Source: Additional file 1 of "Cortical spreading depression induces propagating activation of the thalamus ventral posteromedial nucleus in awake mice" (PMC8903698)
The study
The authors implant a thin gradient-index (GRIN) lens, 0.5 mm wide, into the ventral posteromedial nucleus (VPM) of the mouse thalamus. They image neurons there while inducing cortical spreading depression (CSD), a wave of disturbed activity in the cortex linked to migraine aura, and compare sides, cortical sites, anaesthetics and control treatments.

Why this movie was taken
It is the basic recording from an awake, head-fixed mouse that can move on a running wheel. A drop of KCl (1 µl, 1 mol/L) on the intact dura over the motor cortex, on the same side as the lens, induces CSD. VGluT2-positive (excitatory, glutamatergic) neurons express the calcium sensor GCaMP6s, brighter when calcium rises. Left: raw fluorescence, in grey. Right: the same field as change relative to rest (ΔF/F), blue 0% to dark red 100%. Images were acquired at 5 Hz. The printed clock runs from 41 s to 60 s; its zero is not stated, but is probably the KCl application. Scale bar 0.1 mm.

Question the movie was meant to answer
Does fluorescence in the VPM change during CSD on the same side, and if so, when, where in the field and by how much?

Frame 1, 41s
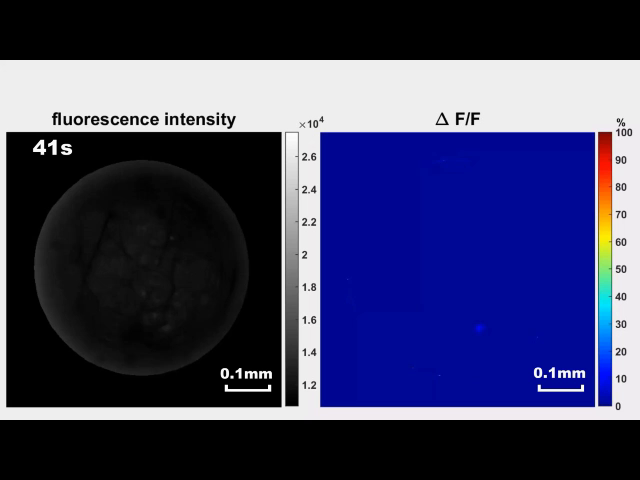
The VPM is the thalamic relay for touch and pain from the face and head: its excitatory neurons receive trigeminal input from the brainstem and project to somatosensory cortex. From other work, layer 6 of that cortex sends glutamatergic axons back to them, while the thalamic reticular nucleus inhibits them. Cortical spreading depression is a wave of near-complete depolarisation that crawls through grey matter at a few millimetres per minute, with massive potassium and glutamate release followed by silence. White matter and other deep structures separate cortex from VPM, so the experiment asks whether a wave started in motor cortex alters these neurons from a distance, probably through synaptic connections.

At 41 s the VPM population is still near its resting calcium level. GCaMP6s fluorescence is low and fairly even, with a few slightly brighter rounded profiles, probably somata, and thin dark lines that are probably blood vessels absorbing light. Relative to rest, nearly the whole field sits at about 0%; one soma-sized spot shows a weak rise, roughly 10%, consistent with sparse spontaneous firing in a single neuron of an awake mouse. Nothing yet suggests a coordinated response. The cortex is not in view, so whether the wave has begun cannot be judged here.

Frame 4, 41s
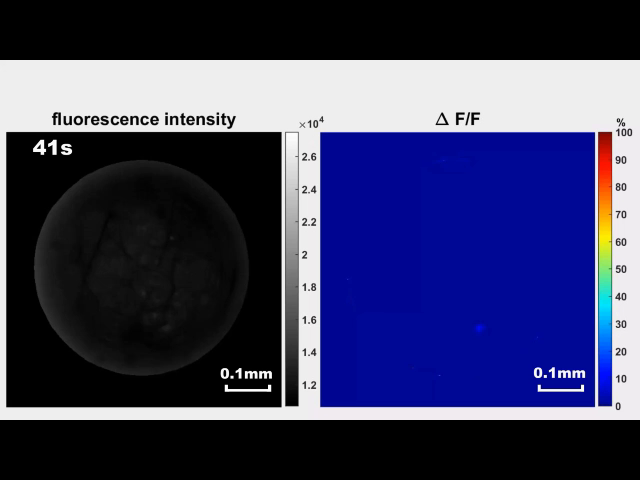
The VPM population has had no time to change: both frames show the same 0.2 s camera sample, so the field still sits near 0% and the one soma-sized spot still reads roughly 10%. They therefore say nothing about whether that neuron's calcium is steady. GCaMP6s fluorescence typically takes a second or more to fade after a burst of spikes, so the spot could be the slow tail of earlier firing or low, continuing activity in that one cell. Later samples are needed to separate the two.

If KCl has already triggered depolarisation in motor cortex, it has not yet produced a detectable shared calcium rise in these relay neurons. A fall in their firing would be harder to exclude, because the scale stops at 0% and resting calcium is already low.

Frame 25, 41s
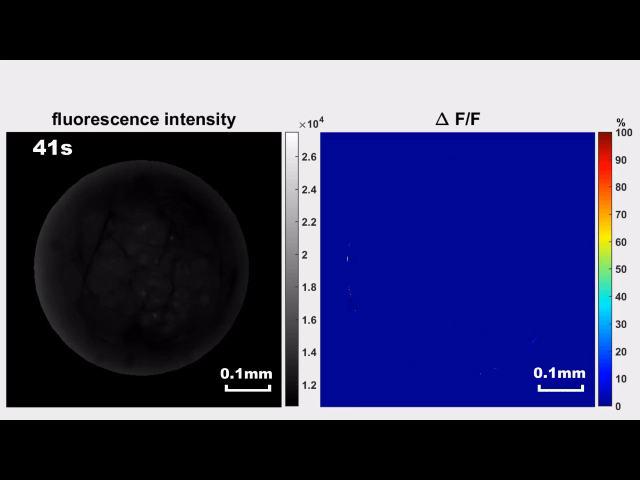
The single neuron that had been slightly active returns to rest: its relative GCaMP6s signal dims step by step from roughly 10% and is now indistinguishable from baseline. That gradual fading in place favours the first of the two earlier readings, the tail of a brief bout of firing, over sustained activity. The cell was probably pumping calcium out of its cytoplasm and into stores while the sensor slowly released its bound calcium. A small focus shift in this moving animal could also dim one spot, although the other somata and the vessels keep their positions in the raw image.

No neighbouring neuron rises as this one falls, so its activity did not recruit a visible local group. The few specks along the lens edge are too small to be somata and probably reflect slight tissue movement. The relay population is therefore quiet, still without a shared calcium response to the cortical KCl.

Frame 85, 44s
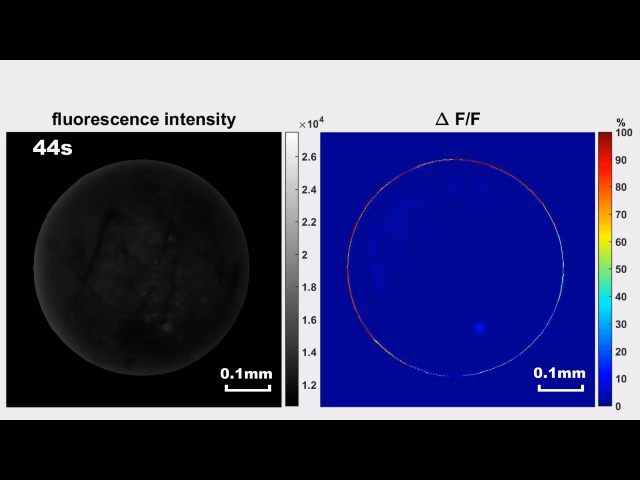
A single VPM neuron, or a tight cluster of cells, probably begins firing late in the 43 s reading. A soma-sized spot rises from baseline to about 12% in relative GCaMP6s signal within half a second and persists at 44 s, matching a local brightening in the raw image. Spikes probably opened voltage-gated calcium channels there. Its neighbours stay near baseline, so this could still be spontaneous or movement-related activity.

The whole population may be stirring too. From about 42 s the raw tissue brightens gradually, by roughly 2% at 44 s, but the relative map hides most of this below its 0% floor; only a faint haze of a percent or two appears, on one side of the field. It could be the first calcium rise in many dendrites and out-of-focus somata. Over the same two seconds the vessels lose some contrast without moving sideways and the lens image widens by about 2 µm, so a change in focus is an equally good explanation.

The ring is not neural activity: the slightly widened lens image overlies dark surroundings and inflates the ratio. The earlier edge specks were therefore probably its beginning, reflecting lens-to-microscope displacement rather than tissue movement. The cause, perhaps running, is not visible.

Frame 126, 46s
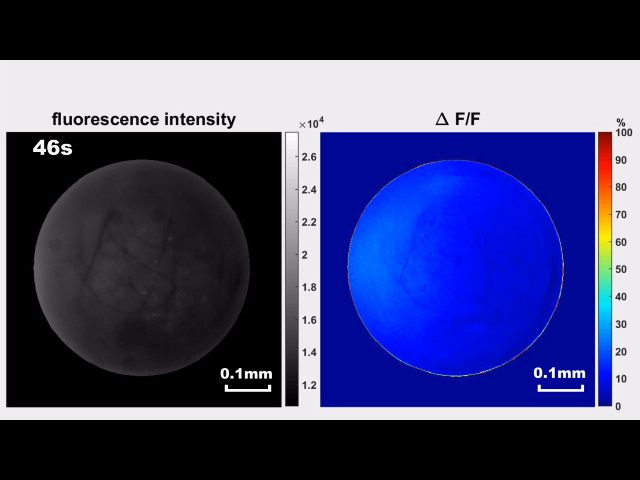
The VPM population now leaves rest: calcium probably rises together in many glutamatergic neurons and their processes. From 44 s relative GCaMP6s signal climbs across the field, reaching about 20% along one side, 12% in the centre and 6% on the far side by 46 s, and the raw tissue brightens too. Because the rise grows out of the faint haze on the stronger side, the haze was more likely its onset than a focus change.

The signal is diffuse, with no individual somata standing out, so dendrites and out-of-focus cells probably contribute much of it. Almost the whole field joins within a second or so, whereas a depolarisation wave moving at CSD speed would need several seconds to cross half a millimetre. That favours shared synaptic drive, perhaps from cortex, although scattered light from a deeper source could mimic synchrony. Movement-related arousal remains possible: in this study's recording after CSD on the opposite side, whole-field fluorescence rises by about 6% when the mouse moves.

The earlier active spot fades into its surroundings, so it did not visibly seed the response.

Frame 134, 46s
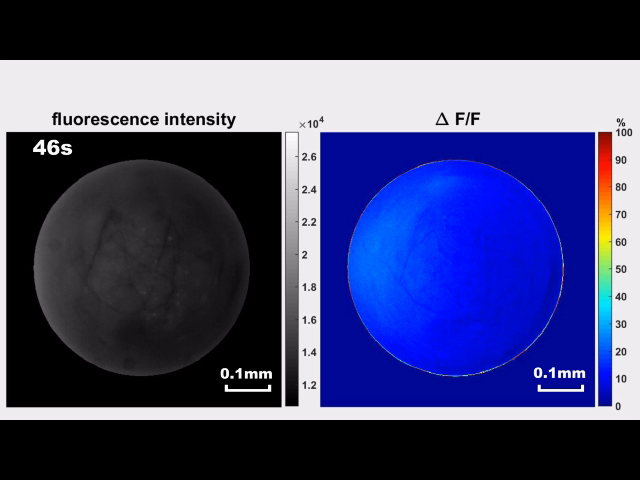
The VPM population's response barely changes: shared calcium stays above rest without building further. Relative GCaMP6s signal remains about 20% along the stronger side, 12% in the centre and 6% on the far side. A brief volley of firing whose calcium is only starting to clear would look like this, because GCaMP6s fades slowly. So would weaker continuing input, with calcium entry roughly balancing removal. Only one new 0.2 s sample separates the frames, so they cannot tell these apart.

The side-to-side gradient stays in place and no front advances into the weaker side. At typical CSD speed a front would move only about 10 µm in one sample, so this adds almost nothing against local spread. The unevenness could reflect stronger input or denser sensor-expressing processes on that side. Vessel outlines persist in the relative signal, so slight displacement, focus change or altered vessel diameter may still contribute to local detail.

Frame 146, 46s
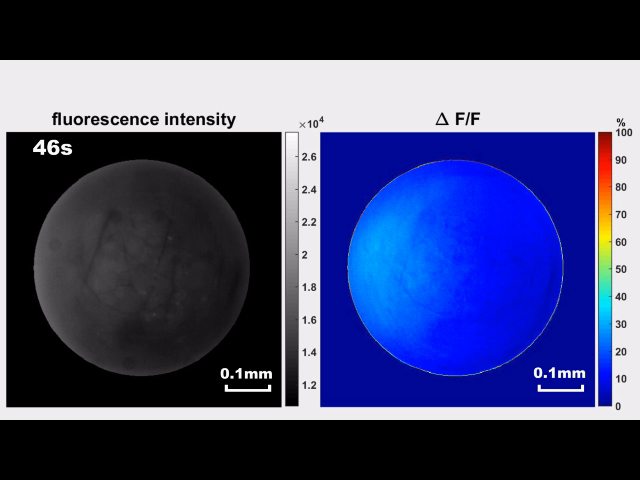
The VPM population resumes its climb: calcium rises again in many glutamatergic neurons on the already stronger side and into the middle of the field. Over 0.6 s relative GCaMP6s signal grows from about 20% to 25% along the stronger side, peaking near 30%, from 12% to 16% in the centre and from 6% to 8% on the far side. The rise is smooth at 5 Hz. Renewed calcium entry now makes a single volley already clearing less likely than continuing or growing input.

The stronger zone reaches inward by roughly 0.1 mm in that time, too fast for a local front at CSD speed. It may not be travelling at all: one fixed gradient of input, or of sensor-expressing processes, would seem to widen as it strengthens, and every part of the field rises together. Descending cortical drive or arousal could still supply that input. Pale, rounded patches brighten in the raw tissue while some fine bright points fade, so a slight focus shift probably adds to local detail.

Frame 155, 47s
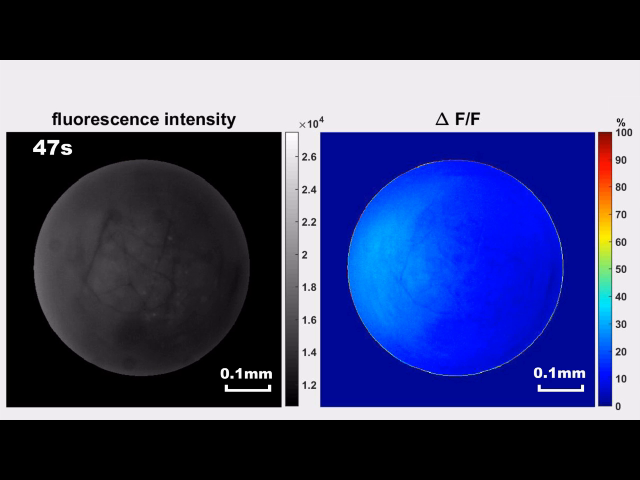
The VPM population keeps its new, higher level: calcium stays raised in the glutamatergic neurons and their processes, with almost no change on the stronger side and a slight further rise in the centre. Relative GCaMP6s signal is about 25% along the stronger side, near 17% in the centre and 8% on the far side. Only one 0.2 s sample has passed, so this cannot show whether input has paused. Because the sensor fades slowly, the level could reflect either continuing spikes or calcium left from recent ones. The stronger zone does not visibly advance, which is compatible with a fixed gradient but tests it little in so short a time.

Capillary-sized vessels remain as thin dark lines in the relative signal. Constant absorption by blood would cancel in that ratio, so their outlines or focus probably differ from the reference period. They do not become sharper here, so nothing in this interval points to a new focus shift or to dilation.

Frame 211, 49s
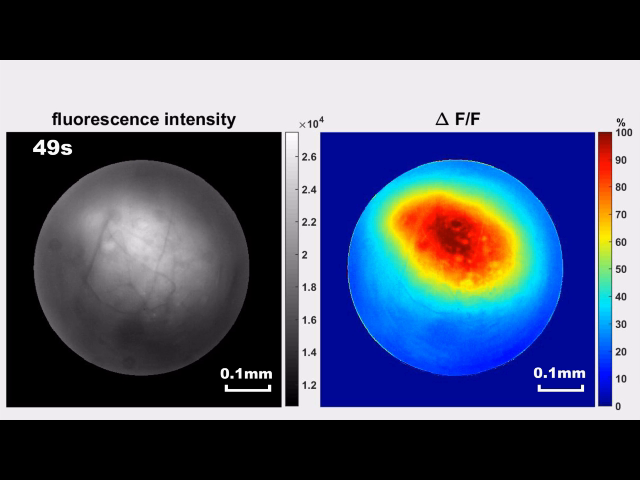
The VPM now enters a much larger, focal calcium surge. In a little over two seconds the peak relative GCaMP6s signal climbs from about 30% to the 100% top of the display, levelling briefly near 50% at 48 s and rising fastest at the end. The surge begins about midway between the stronger margin and the centre, then broadens and shifts its peak inward, while the margin that led earlier stays near 25-30%. This moving peak weakens my fixed-gradient reading: the earlier glow was probably, at least partly, scattered light or early activation from an approaching event.

The peak moves roughly 0.1 mm, about 50-60 µm per second, a speed compatible with spreading depolarisation. Local potassium and glutamate release could therefore be recruiting neighbours, with calcium entering through voltage-gated channels and NMDA receptors. Topographically ordered cortical input could also sweep this way, and calcium alone cannot distinguish the two.

A few soma-sized patches brighten within the diffuse glow in both images, suggesting that cell bodies take part; other small spots rise less than their surroundings. Vessels keep their positions, so focus change cannot explain doubled fluorescence.

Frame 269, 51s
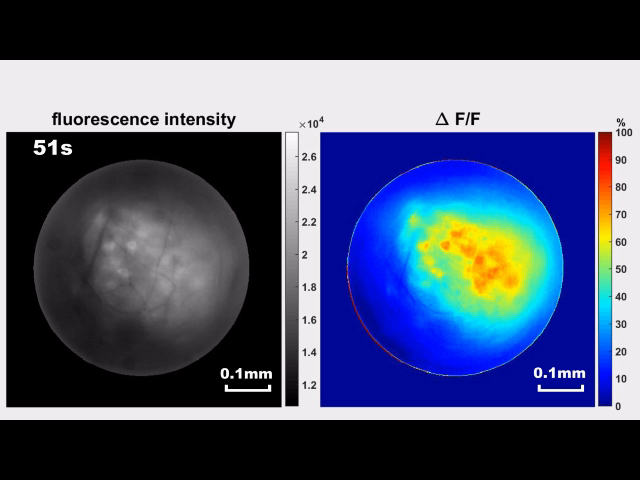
The VPM neurons reach a double peak, then begin to recover from the first-active side. The core touches the display ceiling, dips slightly at 50.0 s and returns to the ceiling at 50.4 s; the raw image, which does not saturate, puts the peak near 110%. The second rise is strongest in earlier-lit tissue and along one flank of the patch, not ahead of it. The tissue also comes into sharper focus in that instant, so part of the rise may be optical. By 51.6 s the core has fallen to roughly 60%, the first-active margin has dropped from about 30% to 10%, and the peak has moved another 0.1 mm or so toward the far side, where calcium rises once more near 51 s.

As the haze fades, rounded, soma-sized profiles stand out, some near 75% against about 45% around them. These are probably relay-cell bodies still holding calcium after dendrites and out-of-focus cells have dimmed, helped by the sharper focus.

In other tissue, spreading depolarisation usually keeps calcium high for tens of seconds. This quick, uneven clearing weakens my earlier suggestion of local spread, despite its matching speed, and favours shifting synaptic bursts, perhaps involving T-type calcium channels or descending cortical drive.

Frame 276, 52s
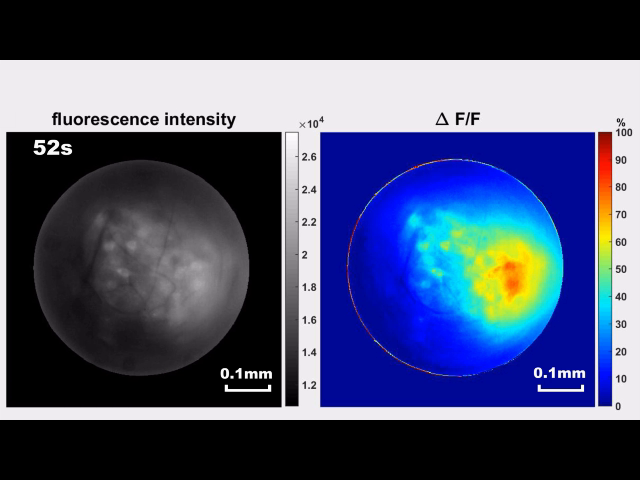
The active zone in the VPM shifts again: neurons toward the far side take up more calcium while those active earlier keep clearing theirs. The far-side core first eases to about 68%, then rises to nearly 80% at 52.0 s, while the earlier-lit somata fall from about 55-70% to 40-50%. These opposite changes, also seen in raw fluorescence, rule out a uniform change in light or focus as the explanation. Recovery is local, and another bout is beginning farther on.

The peak moves about 50 µm, partly by brightening around soma-sized spots that were already active. Those spots had brightened and dimmed before, so some relay cells are probably driven more than once, as repeated input would do. A spreading front cannot be excluded, because the zone as a whole still moves outward. The trailing cells do not visibly rejoin; their drive may have moved on, or reticular inhibition may be holding them silent. Calcium alone cannot tell which.

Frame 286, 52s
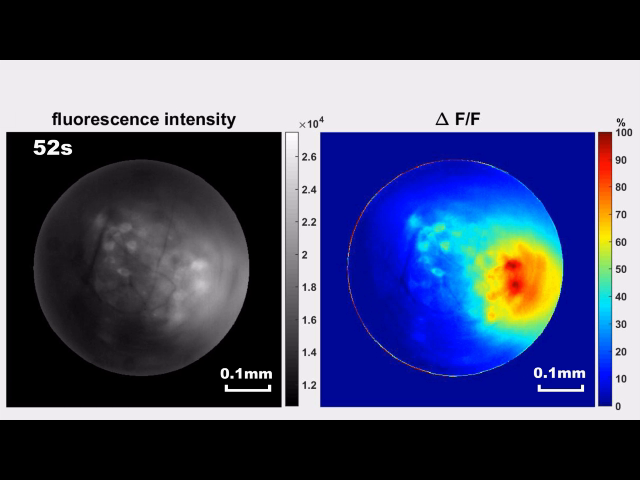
The far-side bout builds. In 0.4 s two spots about 40 µm apart brighten together from nearly 80% to about 95%, and the active patch spreads outward, raising tissue near the far lens margin from about 40% to 50%. Both spots brighten in place in the raw image too. They are slightly larger than a typical soma, so each may be a blurred relay cell or a small cluster. Their shared rise suggests common input, with spikes and perhaps NMDA receptors adding calcium faster than pumps remove it.

Behind them, the haze among the earlier-lit somata drops from about 40% to 35%. Most of those somata dim or level off, but at least one regains about 10 percentage points, so a few trailing cells may be firing again, unless sharper focus lifts them out of the haze. The outer flank advances about 30 µm in 0.4 s, again compatible with a spreading front; cells brightening in place, some behind the front, would also fit repeated synaptic drive. Activity now reaches the lens edge, so it probably continues beyond view.

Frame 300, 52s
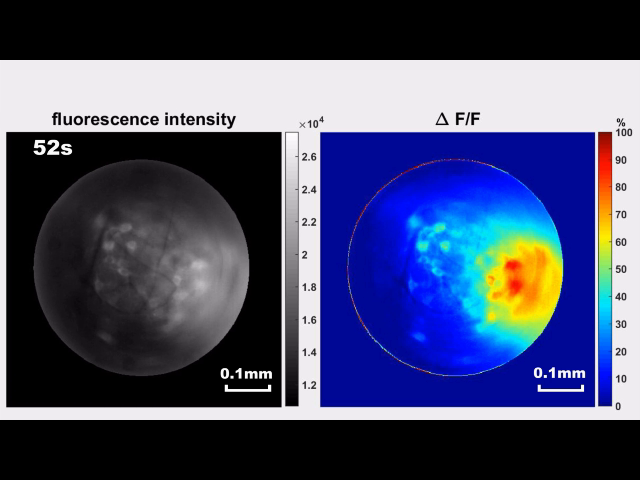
The far-side bout has passed its peak in the two leading spots, and their calcium starts to clear. Relative GCaMP6s signal there slips from about 95% to 88% in 0.4 s, while a patch nearer the far lens margin still rises slightly, from about 68% to 73%. Activity has therefore shifted a little outward, through both fading of the inner cells and late recruitment of the outer ones. Decay that begins in under a second fits a brief burst better than sustained depolarisation.

Along the trailing edge, soma-sized profiles stay near 70% as the haze around them thins to about 50%, repeating the pattern seen in the first group: cell bodies outlast the diffuse signal. The earlier-lit somata hold near 40-48% over the same time.

One soma-sized spot more than 0.2 mm behind the active core rises from roughly 10% to 20% in otherwise quiet tissue, and brightens clearly in the raw image too. It is probably a neuron firing independently of the front, although a slight focus shift, which would also sharpen the trailing somata, could contribute.

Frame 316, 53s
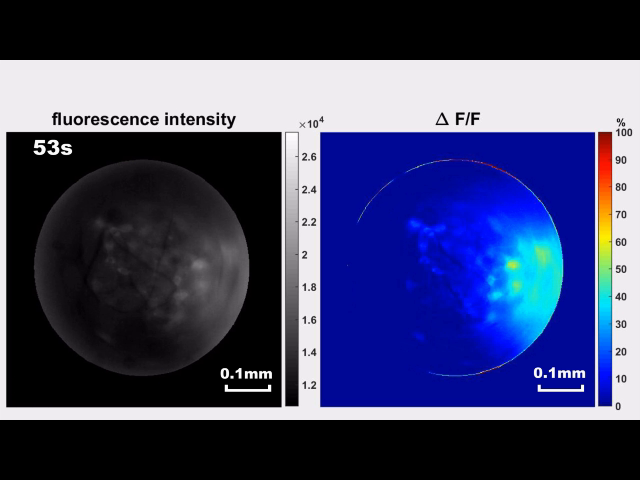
The VPM population probably stops receiving strong drive, and calcium falls across the whole active zone. In 0.8 s relative GCaMP6s signal in the two leading spots drops from about 88% to about 50%, and tissue near the far margin from about 52% to 34%. The earlier-lit somata fall from about 30-45% to below 20%. Such a fall is about as fast as GCaMP6s usually decays, so these neurons are probably firing little while pumps clear calcium. Sustained depolarisation would keep calcium high, so this again favours brief activity.

The decline is smooth and shared by all groups, and no new tissue lights up farther out; the centre of the remaining signal drifts toward the far margin because tissue behind it fades faster. Withdrawal of a common input or reticular inhibition could do this, although slight lens displacement or blood absorption may add a field-wide dimming. The isolated soma behind the zone fades too, from about 20% to below 10%. The first-active side now reads 0%, where the scale hides any fall below rest.

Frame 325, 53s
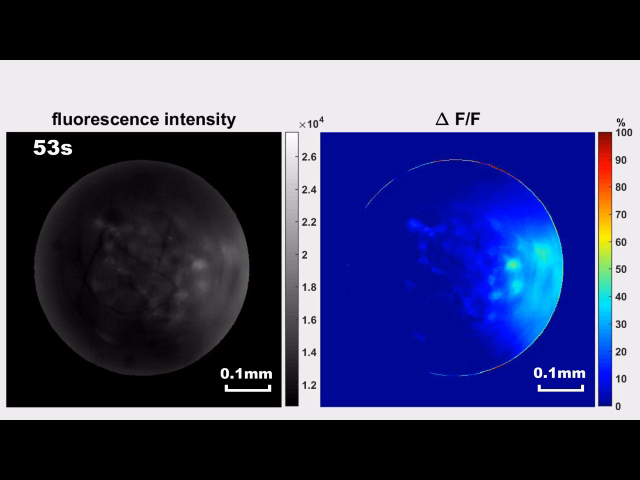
Calcium clearance continues across the VPM, and no group of neurons shows renewed calcium entry. In one 0.2 s sample relative GCaMP6s signal in the two leading spots falls from 54% to 47% and from 48% to 40%, and the margin tissue beyond them from about 34% to 29%. The earlier-lit somata also dim slightly, the brightest to about 12%. Losing roughly a seventh of the signal in 0.2 s fits the sensor's own decay, so these neurons are probably nearly silent while pumps remove calcium. Reticular inhibition or loss of excitatory drive would both allow this.

The fall continues the shared decline of the previous second, without a pause or a local rebound. The rapid decay argues against sustained depolarisation at any one place, but a moving front of brief activity remains possible, as does synaptic drive that came in bouts and has now ended.

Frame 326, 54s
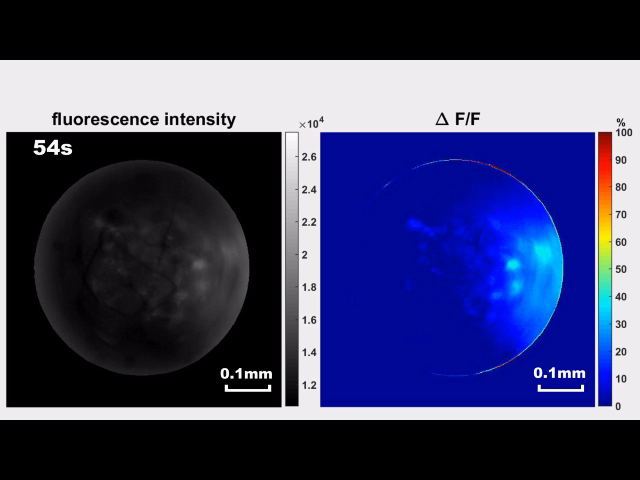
The VPM population keeps recovering: calcium clears in all the late-active groups, and no neuron visibly starts a new bout. In one 0.2 s sample relative GCaMP6s signal in the brighter leading spot falls from about 47% to 39%, its partner from about 40% to 33%, and a patch near the far margin from about 43% to 39%. The spots lose about a sixth of their signal and the patch about a tenth. Both are probably in a largely passive tail, with pumps removing calcium and little new entry; the patch may be slower because it was recruited later.

The isolated soma behind the zone is now almost at baseline, consistent with a short separate burst. A small group of early-lit somata dims little, holding near 10-12%, which could be slow clearance or occasional spikes.

The remaining signal stays on the far side without moving outward, as expected where activity arrived last. Whether a front continues beyond the lens cannot be seen, and the 0% floor would hide any post-burst suppression of firing.

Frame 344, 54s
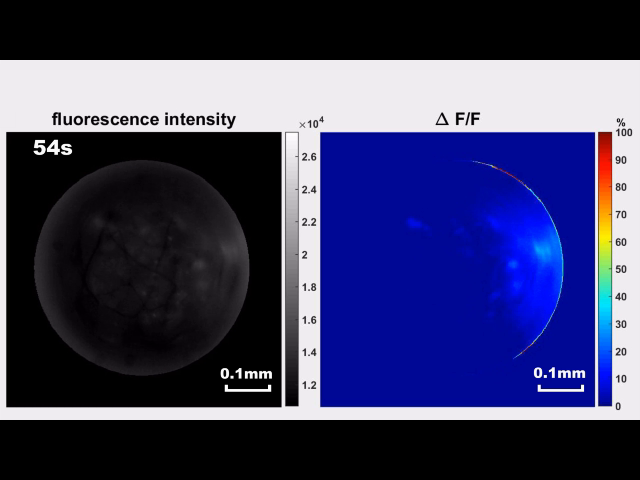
The VPM neurons are finishing their recovery: calcium keeps clearing in every late-active group, and none of them visibly starts firing again. In 0.6 s relative GCaMP6s signal in the brighter leading spot falls by half, from about 39% to 19%, and its partner drops to about 15%. A patch near the far margin starts equally high, at 39%, but falls only to 28%, so it is now the brightest tissue. It was probably recruited last, having peaked after the spots, or may be receiving a little continuing input.

The early-lit somata that had held near 10-12% now fade to about 7%, which favours slow clearance over sustained firing.

Raw fluorescence also appears to dim slightly on the first-active side, already at the 0% floor. Calcium there may be dipping below rest, as suppressed firing would allow, but absorption by extra blood or slight lens displacement could do the same.

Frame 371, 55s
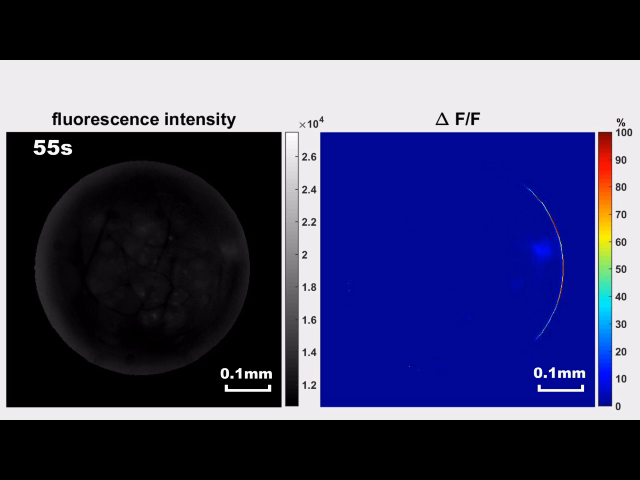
The VPM relay neurons have almost completed recovery: calcium falls to or below rest in nearly all of them, and no new bout begins. Relative GCaMP6s signal in the two leading spots sinks from about 15-20% to near 0%, the surrounding haze disappears, and the early-lit somata vanish. Only the patch near the far margin remains, fading in place from about 28% to 11%. Its steady decline favours late recruitment over continuing input.

Raw fluorescence also dims on the first-active side, already at the 0% floor, and is now about 2% below its level at 41 s, which strengthens the case for a dip below rest. Lost cortical drive or reticular inhibition could probably silence tonic firing there. Increased blood absorption, slight refocusing (the vessels look crisper), a sideways lens shift of about 2 µm, or sensor bleaching remain alternatives.

A field-wide dip would also steepen the apparent decay of every cell, so these last falls may be faster than calcium clearance alone.

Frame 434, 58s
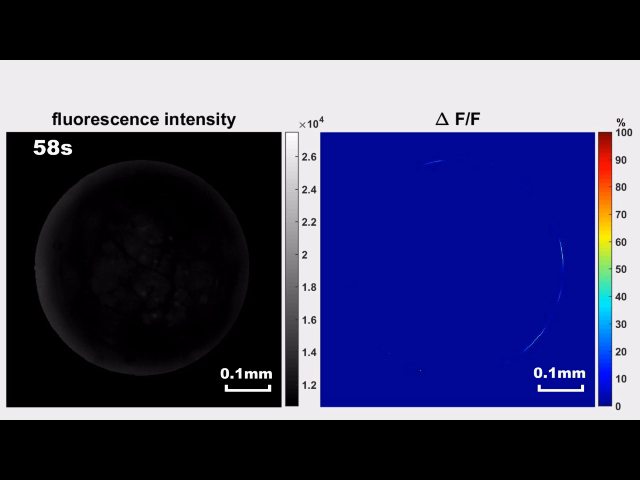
The VPM population ends its calcium event and may fall below its resting level. The last far-margin patch fades from about 10% to baseline by 56 s, and no neuron then rises above 0%. Raw fluorescence continues to dim across the tissue, including groups recruited early and late, mostly between 55 and 57 s. It then changes little, with no rebound by 58 s, and lies about 4% below its level at 41 s.

Active relay neurons normally keep some calcium and bound sensor, so loss of tonic firing could produce this drop. Withdrawn cortical drive, reticular inhibition or hyperpolarisation after the burst could each silence them; these images cannot separate them.

The dimming levels off, which makes sensor bleaching, one of my earlier alternatives, less likely as the main cause. A delayed rise in local blood volume would absorb light on a similar timescale. Vessels also lose contrast while fine somata remain visible, so a focus shift may contribute. The relative map cannot show the dip below 0%, and nearly a third of the raw field is now at black, so the true depth is probably somewhat greater.

